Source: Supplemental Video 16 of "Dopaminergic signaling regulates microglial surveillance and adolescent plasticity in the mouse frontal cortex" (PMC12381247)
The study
The authors image microglia and dopamine axons in the M2 frontal cortex of awake, head-fixed mice through a chronic cranial window with a two-photon microscope, and test whether dopamine signalling affects microglia in adolescent and adult animals.

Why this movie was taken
It appears to be the adult, stimulation-only case (its own caption was cut off; identified from file order and the "Stim" label), for comparison with unstimulated adults and adults given a D2 receptor blocker. Mice are CX3CR1-GFP x Th-Cre, about P70-P100, with Cre-dependent ChR2-tdTomato virus injected in the ventral tegmental area. Blue light (473 nm, 50 Hz trains, one train per min for 10 min) was delivered over the window. Single panel, greyscale, taken to be the GFP channel, which labels microglia; axons are not shown in a separate colour. Eight frames, 10 min apart, labelled 10 to 80 min; the zero point of this clock is not certain. Each is a maximum projection, probably 30 µm thick as in the sister movies. Scale bar 20 µm.

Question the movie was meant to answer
Do adult microglial processes, and the area they survey, change over the period after dopamine axon stimulation, and if so how?

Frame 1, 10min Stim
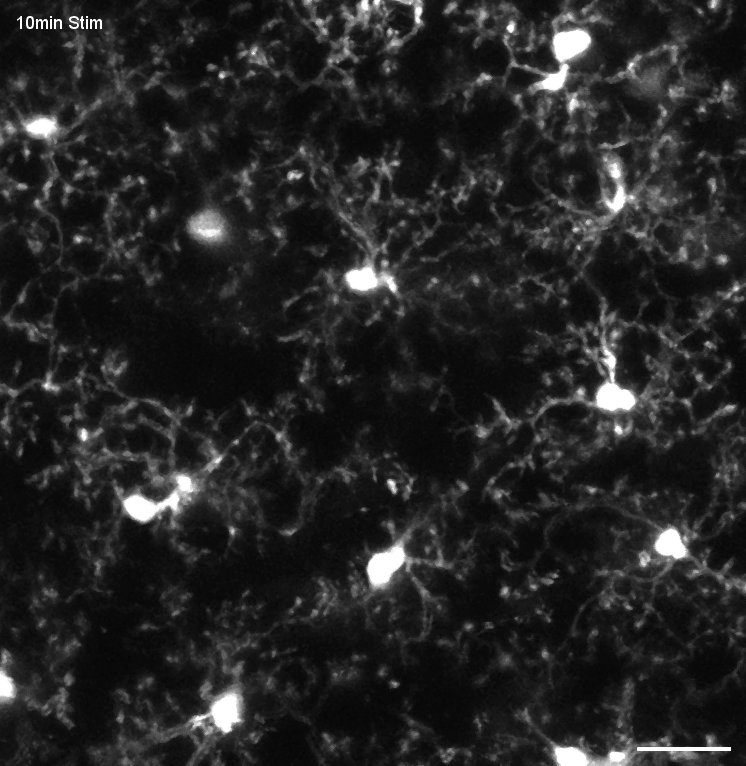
These are adult cortical microglia, the brain's resident macrophages, which express GFP from the fractalkine receptor locus (CX3CR1). Each cell normally keeps its soma in place while its fine processes extend and retract over minutes, sampling synapses, axons and vessels within a territory that overlaps little with its neighbours'. Actin turnover drives this motion. In brain slices, baseline surveillance depends on the potassium channel THIK-1, whereas P2RY12 is needed for directed growth toward ATP or ADP from damage but not for surveillance itself (PMC5783715). In awake mice, noradrenaline is known to restrain surveillance through β2 receptors. The experiment asks whether dopamine is another such signal: light drives ChR2-bearing axons from the ventral tegmental area, and the released dopamine could reach microglial receptors directly or act through neurons and astrocytes. Neither the axons nor dopamine is visible here.

At this first time point the microglia look homeostatic. About a dozen compact somata, most about 5–6 by 7–10 µm, lie spaced apart, each sending out a few primary branches that divide into fine, knobbly twigs. No cells cluster or take on a rounded, amoeboid form, which argues against overt injury. Coverage is uneven: the dark gaps could hold neuronal somata, vessels or currently unsampled neuropil. One microglial cell toward the upper right curves around a dim oval, perhaps its own nucleus or a contacted structure. Because the clock's zero is uncertain, this may not be a pre-stimulation baseline, and a single frame cannot show motility.

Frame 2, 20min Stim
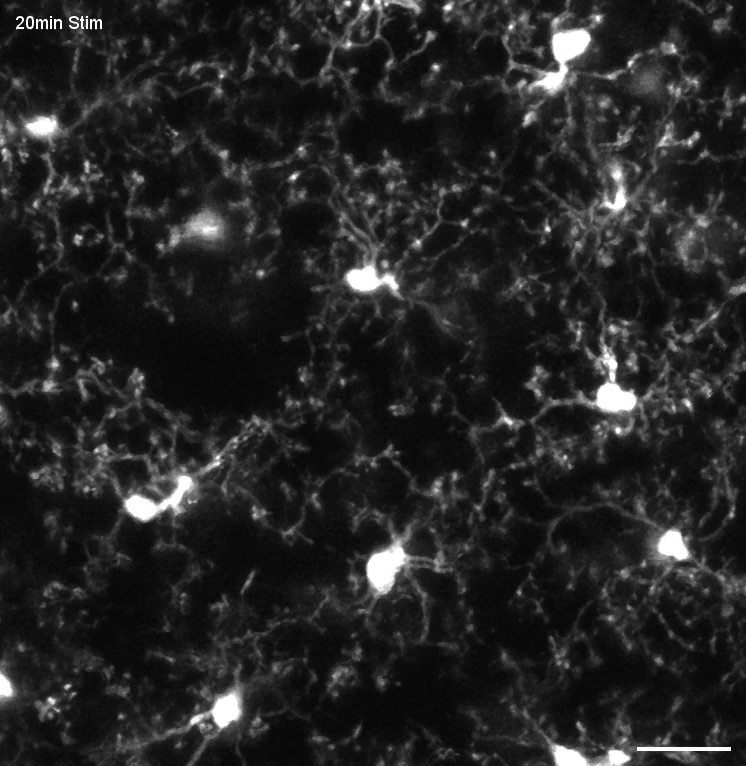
The adult microglia are surveying: over ten minutes their fine twigs are rebuilt while cell bodies and most thick primary branches stay put. That split fits known microglial mechanics, in which rapid actin turnover drives terminal processes and more stable, microtubule-containing trunks anchor them. The central microglial cell now shows a clearer forked branch with knobbly tips reaching toward its upper-right neighbour, and near the cell curved around the oval a forked, swollen ending has appeared. Elsewhere, twigs seen earlier are missing or rerouted, including part of the arched process from the elongated cell on the left, so extension and withdrawal occur side by side.

Processes do not converge on one point, as they would toward a focal ATP source such as a lesion. The large dark gap remains mostly unvisited. Branches look crisper now, probably partly from steadier focus, so I would not yet read a net gain in surveyed area, nor credit dopamine over ordinary surveillance.

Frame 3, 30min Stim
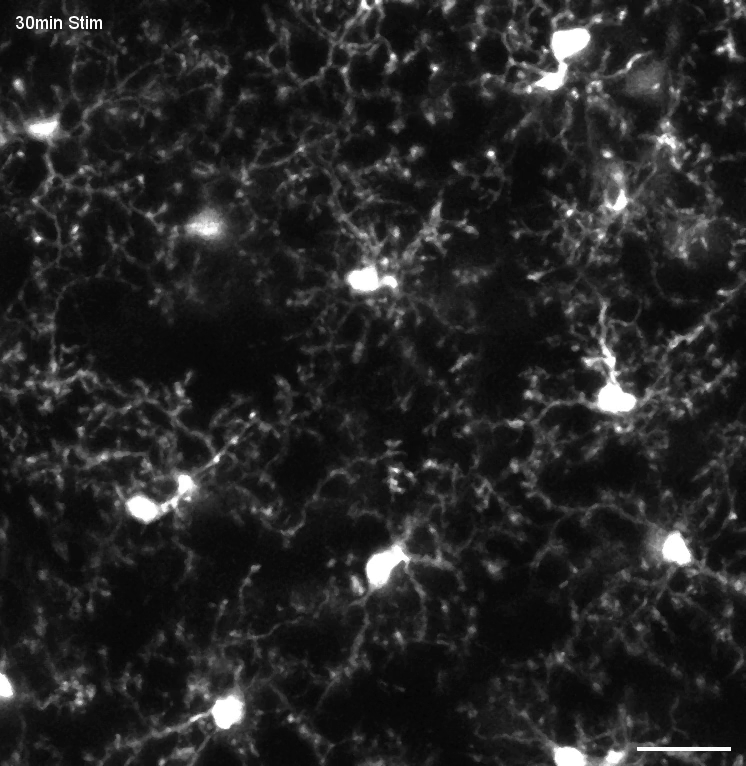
The adult microglia keep turning over their fine arbors, and two of them now remodel mid-sized branches as well. In the central cell, the slender fork toward its upper-right neighbour has become a broad branch with stubby, splayed tips. It reaches no farther than before, so this looks like reshaping rather than outgrowth. The cell below and to the right changes similarly: its ascending process is thicker and smoother with a short new side arm, while the knobbly twigs flanking it have thinned out. Probably cytoplasm and membrane flow into these branches as side twigs are withdrawn, driven by local actin rearrangement, though a slight focal shift could exaggerate the thickening.

Elsewhere change goes both ways. The lowest central cell shows a longer descending process, while the looped twigs beneath the lower-right cell have faded. Somata hold position and the large gap stays mostly empty. With no common direction across cells, local cues explain this as well as a tissue-wide dopamine effect would.

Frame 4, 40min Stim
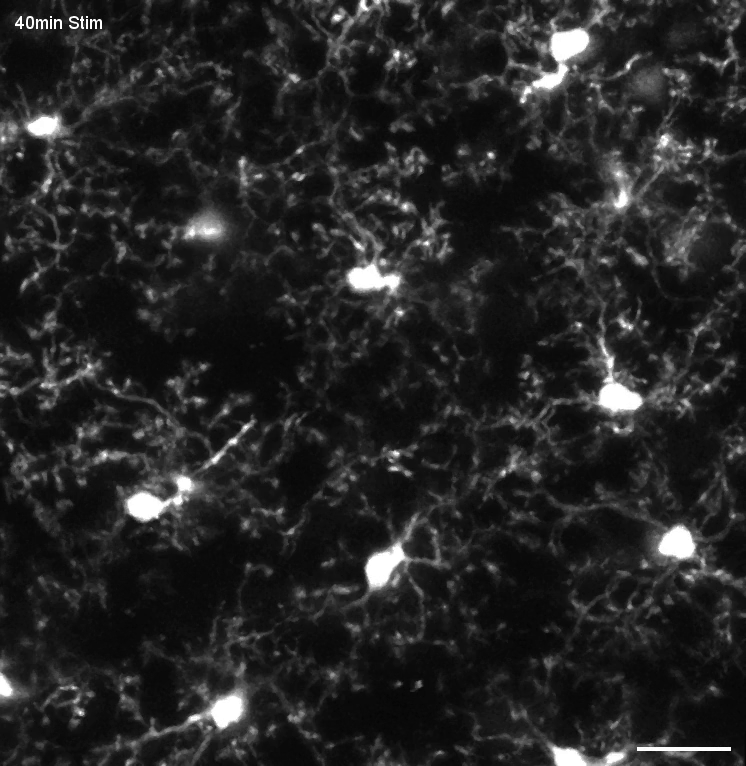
The microglia go on replacing their terminal twigs, and the thickened branches of the last interval prove short-lived. In the central cell the broad branch with splayed tips has given way to a bushy tuft of short, fine twigs in about the same place. The cell to its lower right has lost the short side arm at the base of its ascending process; that process is slimmer and again flanked by knobbly twigs. Membrane and cytoplasm probably shift between trunk and side twigs as actin reorganises, so the thickening looks like a passing state of surveillance rather than lasting activation.

The microglia also begin to enter the large gap. At its lower edge, the upper-left branch of the elongated cell on the left now carries a forked tuft about 12 µm tall where a smaller twig stood, and other twigs hang down below the blurred cell body. Losses balance this: the lowest central cell has mostly lost its long descending process, though a clearer one rises toward its upper right, and twigs between the central cell and its upper-right neighbours have thinned, leaving a wider unsampled area. Somata hold position, and nothing yet shows a coordinated change attributable to dopamine.

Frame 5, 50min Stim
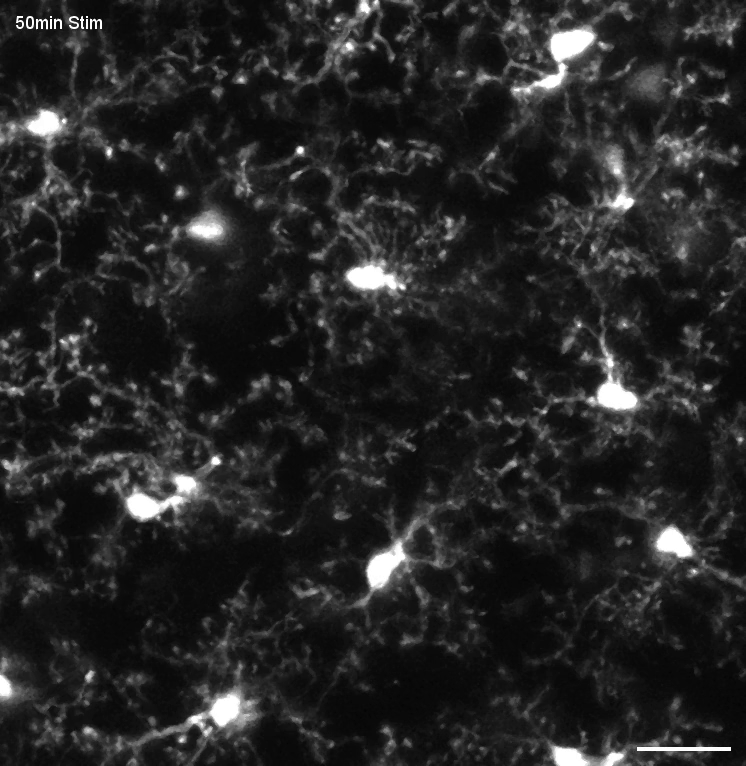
The adult microglia keep exchanging long sampling processes for local twigs, and the clearest event is a withdrawal. The elongated cell on the left has pulled back its straight, unbranched process toward the upper right: about 20 µm long ten minutes ago, it is now a stub of roughly 8 µm with a bright bulb at its tip. That averages at least 1.2 µm/min, close to the mean tip speed of about 1.4 µm/min reported for microglia in awake mouse cortex (PMC10746140). The bulb probably holds cytoplasm and membrane gathered as the actin core shortened, although tilting out of the imaged slab could also foreshorten a process.

Growth balances this elsewhere. New looped twigs occupy neuropil beside the blurred, deeper-looking cell body. In the large gap, the forked tuft from the same elongated cell reaches about 4 µm farther in, toward a thin strand descending from below the blurred cell body, while the right side stays mostly open. The central cell's tuft has opened into a fan of slender branches. Somata stay put, and neighbouring cells change in different directions, so this still fits locally steered surveillance, with no clear dopamine-driven shift.

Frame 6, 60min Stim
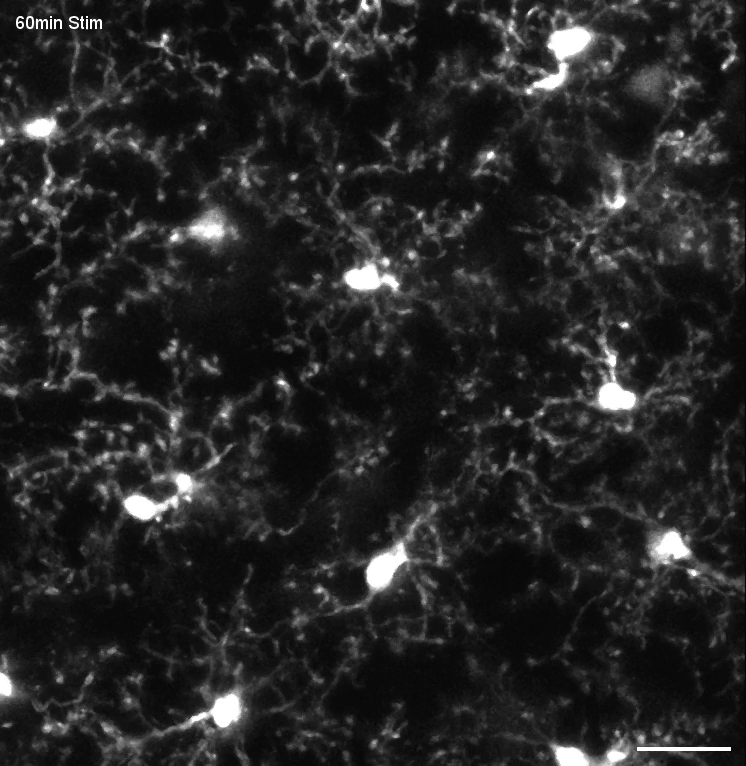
The adult microglia reverse some of their recent moves, which fits withdrawal being a reversible step in surveillance. The elongated cell on the left re-extends the process it had pulled back: the bulb-tipped stub of about 8 µm is now a tapered process of roughly 12–13 µm along a similar path. Membrane and cytoplasm held in the bulb probably fed renewed actin-driven growth, though a change in tilt could contribute.

The same cell's upper-left branch keeps its foothold in the large gap, where its tuft has become bright knobs on a thin stem, so sampling there is sustained while individual twigs change. The central cell replaces its fan of slender branches with a denser trunk toward the upper left, leaving less twig cover just above its soma. The lowest central cell's lower-left process is now continuous and longer, reaching toward the bottom-left cell. Some trunks look crisper and one right-hand soma hazier, so a small focal shift probably exaggerates some changes. Somata hold position; opposing changes still give no clear sign of a shared dopamine response.

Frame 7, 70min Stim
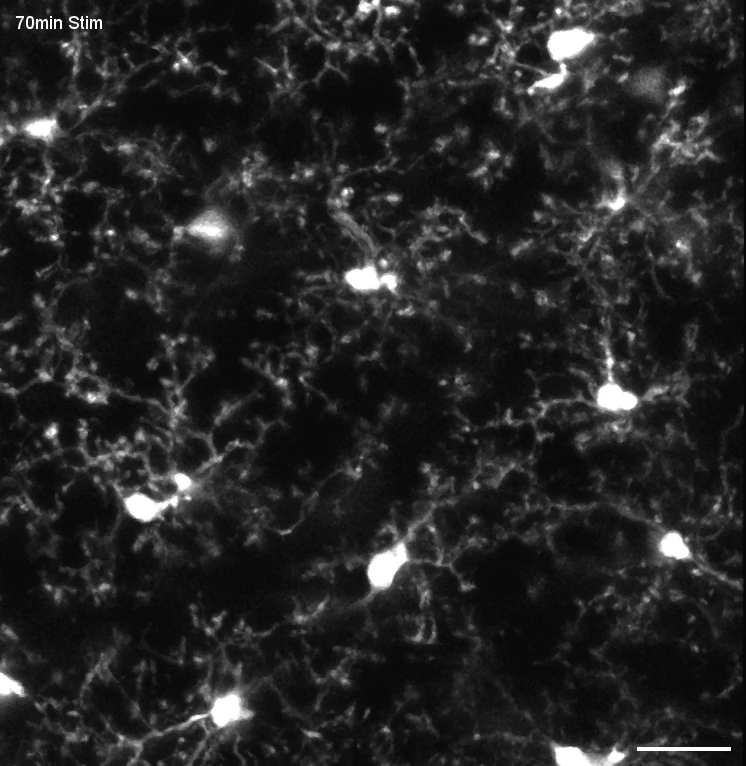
The adult microglia continue trading one sampling site for another, with the clearest gain in the large gap. There, the ascending branch of the elongated cell on the left now carries a forked crown of bulb-tipped twigs on a thicker stem, where separate knobs on a thin stem sat ten minutes ago. Its leftward branch has slimmed and now bears looped twigs. Probably actin-driven budding built the crown, though some twigs may have entered the imaged slab. New twigs also enter from the gap's right side. The left part of the gap, nearly empty at 10 min, is now covered about as densely as the rest of the field, so at least that part is open neuropil rather than space blocked by a vessel or cell bodies throughout the imaged depth.

The lowest central cell's lower-left process has faded and broken up, but fragments stay on the same path, so thinning or tilt out of the slab are both possible. Its rightward process gains a forked side branch about 6 µm long. The central cell's trunk thickens and ends in bright knobs. One right-hand soma is sharper now, so a focal shift contributes. Somata hold position, and this looks like redistribution of surveillance, with no clear field-wide gain attributable to dopamine.

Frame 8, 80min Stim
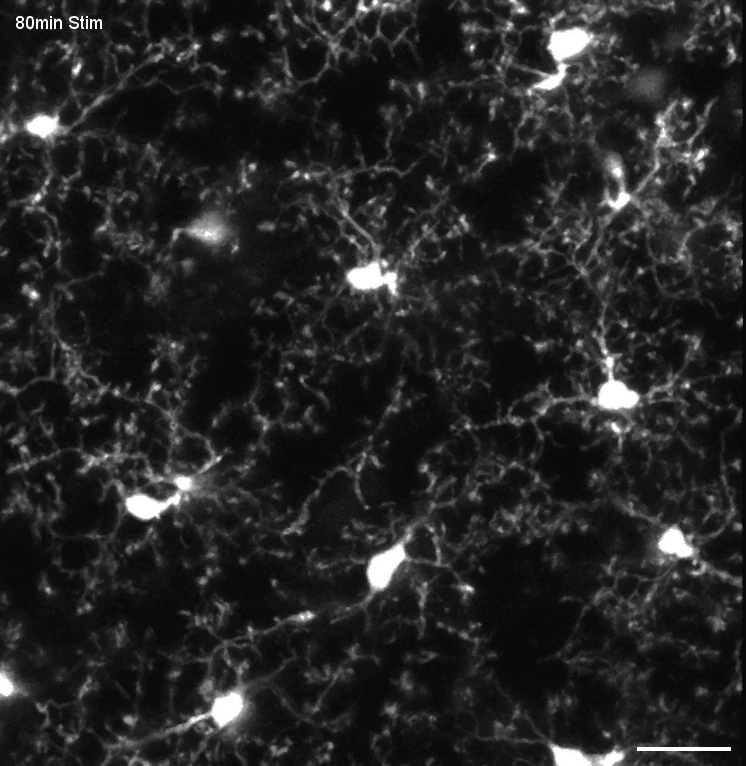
The adult microglia keep remodelling their arbors, and the twigs of the last interval are replaced more than withdrawn. In the large gap the elongated left cell's forked crown has become finer twigs and scattered knobs without its thick stem, yet they reach as far in as before and cover only slightly less of the gap. The central cell's thick trunk has given way to slimmer branches. Meanwhile a beaded process now runs through the sparse neuropil between the central cell and the lowest central cell, with a new side branch about 8 µm long. Part of it was already there, so local actin-driven extension, entry into the imaged slab, or both could explain the rest.

The lowest central cell's lower-left process is continuous again over about 35 µm on the same path, with a bright swelling midway. Fragments of it were visible ten minutes ago, so either short stretches regrew or the whole process tilted back into focus. Many twigs look finer and crisper everywhere, which favours better focus for at least part of this.

Somata still hold position. By eye, these 80 minutes show redistribution without a sustained change shared by all cells; the slow occupation of the large gap is local. Measuring surveyed area against unstimulated adults would be needed to detect a dopamine effect.

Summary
Adult cortical microglia keep their somata in place while rebuilding fine processes to sample the surrounding neuropil. Actin turnover is known to drive this movement; THIK-1 channels sustain it and noradrenaline restrains it, while P2RY12 directs growth toward damage (PMC5783715). From 10 to 80 min, about a dozen ramified cells replaced twigs throughout the field: roughly half of the fine structure in each frame was gone or moved ten minutes later, and a similar amount had appeared. None migrated, rounded up or sent processes to a common target. The central cell's broad, splayed branch at 30 min gave way to finer twigs by 40 min and a fan by 50 min. The elongated left-hand cell shortened a straight process from about 20 to 8 µm between 40 and 50 min; it partly re-extended by 60 min and was short, about 10 µm, at 80 min. The most sustained change was local: from 30 min on, another branch of that cell sent twigs into the large gap, whose left part went from nearly empty to about as covered as the rest of the field by 70 min. Elsewhere cover was lost, notably between the central cell and its upper-right neighbours. Focus and tilt probably account for some changes, including the apparent fading of one long process at 70 min.

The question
The movie answers it partly. Processes clearly change: compare 10 with 30 min, 50 with 60 min, and 20 with 70 min for the large gap. Net area does not clearly change: fine processes cover about 17–18% of the field in every frame, and places emptiest at the start fill while those emptiest at the end were fuller before, as redistribution predicts. The frames have nearly identical brightness distributions, probably from intensity matching, which could hide a modest net change. Ten-minute turnover is similar in one unstimulated adult movie and one with the D2 blocker, but each is a single example and the unstimulated one blurs with time. Without a certain pre-stimulation frame or visible axons, this movie alone cannot attribute anything to dopamine. Surveyed area must be measured across animals.

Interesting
1. The elongated left-hand cell keeps two bright bodies joined by a curved bridge in every frame shown. It could be one soma bent around another structure, or two closely joined cells. I am confident of the shape, not its meaning; nuclear, neuronal and vessel labels with z-stacks would distinguish these.

2. Some processes keep their paths while their twigs change. One strand above the lowest central cell persists from 10 to 80 min, and the latter's lower-left process reuses a route toward its neighbour. They may follow axons, dendrites or capillaries. Confidence is moderate for persistence, low for guidance; test with two-colour imaging including dopamine axons.

3. The large gap is occupied step by step. Twigs from its lower edge advance about 13 µm by 60 min, only about 0.3 µm/min net although single processes move several times faster, and they hold that reach to 80 min while being replaced. At least the left part was therefore unsampled neuropil, not space filled by a vessel or cell bodies. Confidence is high that it fills, moderate that this is growth rather than depth drift, since the parent branch stays in view, and low that dopamine is involved; z-stacks and comparison with gaps in unstimulated animals would test this.

